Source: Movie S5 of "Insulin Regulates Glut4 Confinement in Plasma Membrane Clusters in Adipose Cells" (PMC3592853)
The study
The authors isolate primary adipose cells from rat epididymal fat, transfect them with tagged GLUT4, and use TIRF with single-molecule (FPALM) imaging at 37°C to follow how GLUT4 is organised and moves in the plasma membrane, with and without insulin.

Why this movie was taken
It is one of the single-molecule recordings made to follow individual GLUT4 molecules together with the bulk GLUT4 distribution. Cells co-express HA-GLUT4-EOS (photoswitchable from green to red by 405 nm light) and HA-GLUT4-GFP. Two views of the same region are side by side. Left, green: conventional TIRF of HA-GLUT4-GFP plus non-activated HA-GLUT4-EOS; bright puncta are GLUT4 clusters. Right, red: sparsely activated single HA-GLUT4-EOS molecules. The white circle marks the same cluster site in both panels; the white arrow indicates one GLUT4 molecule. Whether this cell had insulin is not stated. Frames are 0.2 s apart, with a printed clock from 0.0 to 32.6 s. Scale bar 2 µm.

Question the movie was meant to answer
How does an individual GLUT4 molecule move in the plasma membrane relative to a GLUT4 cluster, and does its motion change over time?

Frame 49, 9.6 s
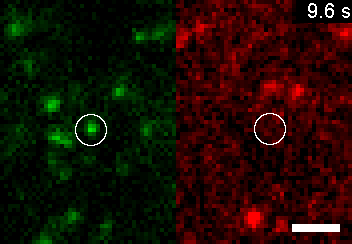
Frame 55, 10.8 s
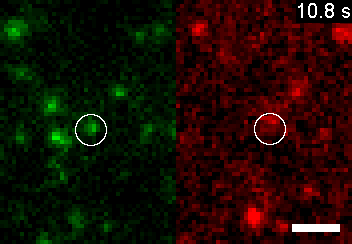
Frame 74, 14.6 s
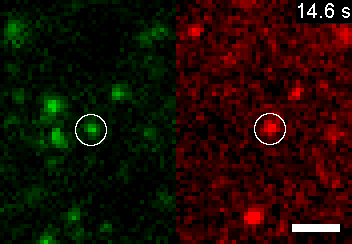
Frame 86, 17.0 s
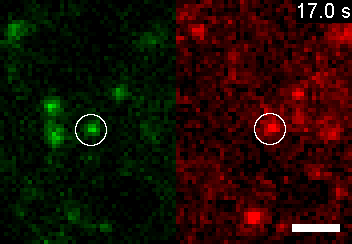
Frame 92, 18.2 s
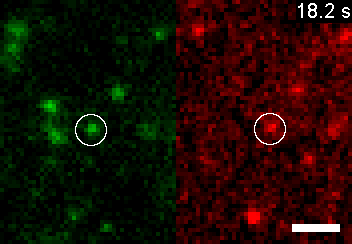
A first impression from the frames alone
A freely moving GLUT4 molecule becomes nearly immobile at an existing cluster and is held for about 22 s. Seen: an activated signal about 1.8 µm out at 9.6 s is about 1.3 µm out at 10.2 s and inside the circle at 10.8 s. It is compact by about 11.4-12.0 s and then stays on the bulk punctum to 32.6 s. Inference: this is diffusion followed by capture at a cluster that existed before arrival, so clusters can recruit from the surrounding membrane and need not come only from vesicle fusion. No release or internalisation is seen. Identity with the arrowed molecule is probable but not secure, because of the step near 6.4-7.0 s and the encounter at 8.2-9.0 s.

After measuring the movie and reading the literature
A wandering glucose transporter is caught by a cluster
In one recorded event, a spot taken to be a single glucose transporter drifts across a fat cell's membrane, meets an existing cluster of the same transporter and stays there for about 22 seconds until the recording ends, which is what the source paper made this movie to show.

GLUT4, the insulin-responsive glucose transporter, sits in the fat-cell membrane as mobile molecules and stationary clusters. The first reader saw a mobile molecule reach a cluster and stay about 22 s. This is a single event, in a cell whose insulin treatment is not stated. Strict identity of the molecule, pooling over many entries and an insulin comparison could not be tested.

The event is there. Red frames are a four-frame running mean, so I approximately undid the averaging. A path search without hand-chosen positions follows a spot from 1.75 µm away at frame 46 to the cluster at frame 55. No earlier window (0 of 43) and no other end point (0 of 84) scores as well. The step size falls at frame 54-56. Signal above the circle falls as signal inside it rises. The held spot then has a flat mean square displacement. The cluster was visible in green throughout. By an automatic search, one of 8 green puncta gains a lasting red signal, and none of 119 other sites does.

The main rival is that the wanderer vanished while a second molecule was switched on in the cluster. Against it, light at a place between the two improves the fit more than at any of 117 other places, and the field shows no rise in red at entry. For it, the fitted spot is broad and bright just after entry and the summed signal is not conserved. The free diffusion coefficient is 0.09 µm²/s only if one large step is included, and 0.05 without it. A simpler tracker lost the spot. I put capture of the wanderer at 0.9.

The hold is a lower limit because the movie ends first, and it assumes one molecule persists through a dip at frames 78-80. What holds the molecule is untested. The link to the molecule arrowed at 0 s is not established.

None of three other movies opened shows a clear second capture. S6 shows release, S4 confinement, and S1 is dominated by activation steps and crowding.

Nothing here is new. Figure 4a and 4c of the source show this field, the trajectory and the change of motion. The abstract, text and movie legend state trapping at existing clusters, and the paper proposes that clusters begin by vesicle fusion and then exchange with mobile molecules. The reader's recruitment inference is the authors' own.

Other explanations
1) Wanderer vanishes and a second molecule is activated in the circle: 0.07. For: activation at puncta is real in S1; broad, bright fits at frames 55-58 could be two sources. Against: the intermediate-place test, the unseeded path, no field-wide rise at frames 53-57.
2) Apparent confinement made by the running mean: below 0.01; a 4-frame mean cannot explain 22 s, and the held spot is still in independent windows.
3) Vesicle arrival: 0.02. Green shows no clear rise at entry, but is sampled only every 1.2 s and no pH-sensitive fusion marker is present.
4) Later exchange of the held molecule, e.g. at the dip at frames 78-80: about 0.1, compatible with capture; blinking is simpler.

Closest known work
PMC3592853 (source, opened): same event, field and conclusion, with rates and insulin effect. Left as new: nothing. The authors say clustered molecules keep moving inside clusters (Fig. 3b); this movie cannot resolve that, so "nearly immobile" is not a contradiction.
PMC10600063 (2023 review, opened in passages): repeats the source's cluster and monomer model.
PMC3427691 (2010 dispersal paper): not openable.
PMC7060040 (KRas trapping in nanodomains): search abstract only; similar free-to-immobile switching in another protein.

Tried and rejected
Running-mean artefact: rejected. Local activation: disfavoured, not excluded. Drift: reference spot moves 0.037 µm rms. Nearest-peak back-tracking: failed in noise, replaced by a best-path search. S1 arrivals: unusable; the first report gave seven onsets at frames 21-25, but a check listed eight, one of them set by the search start; corrected in a check. Link to the molecule arrowed at 0 s: not established.

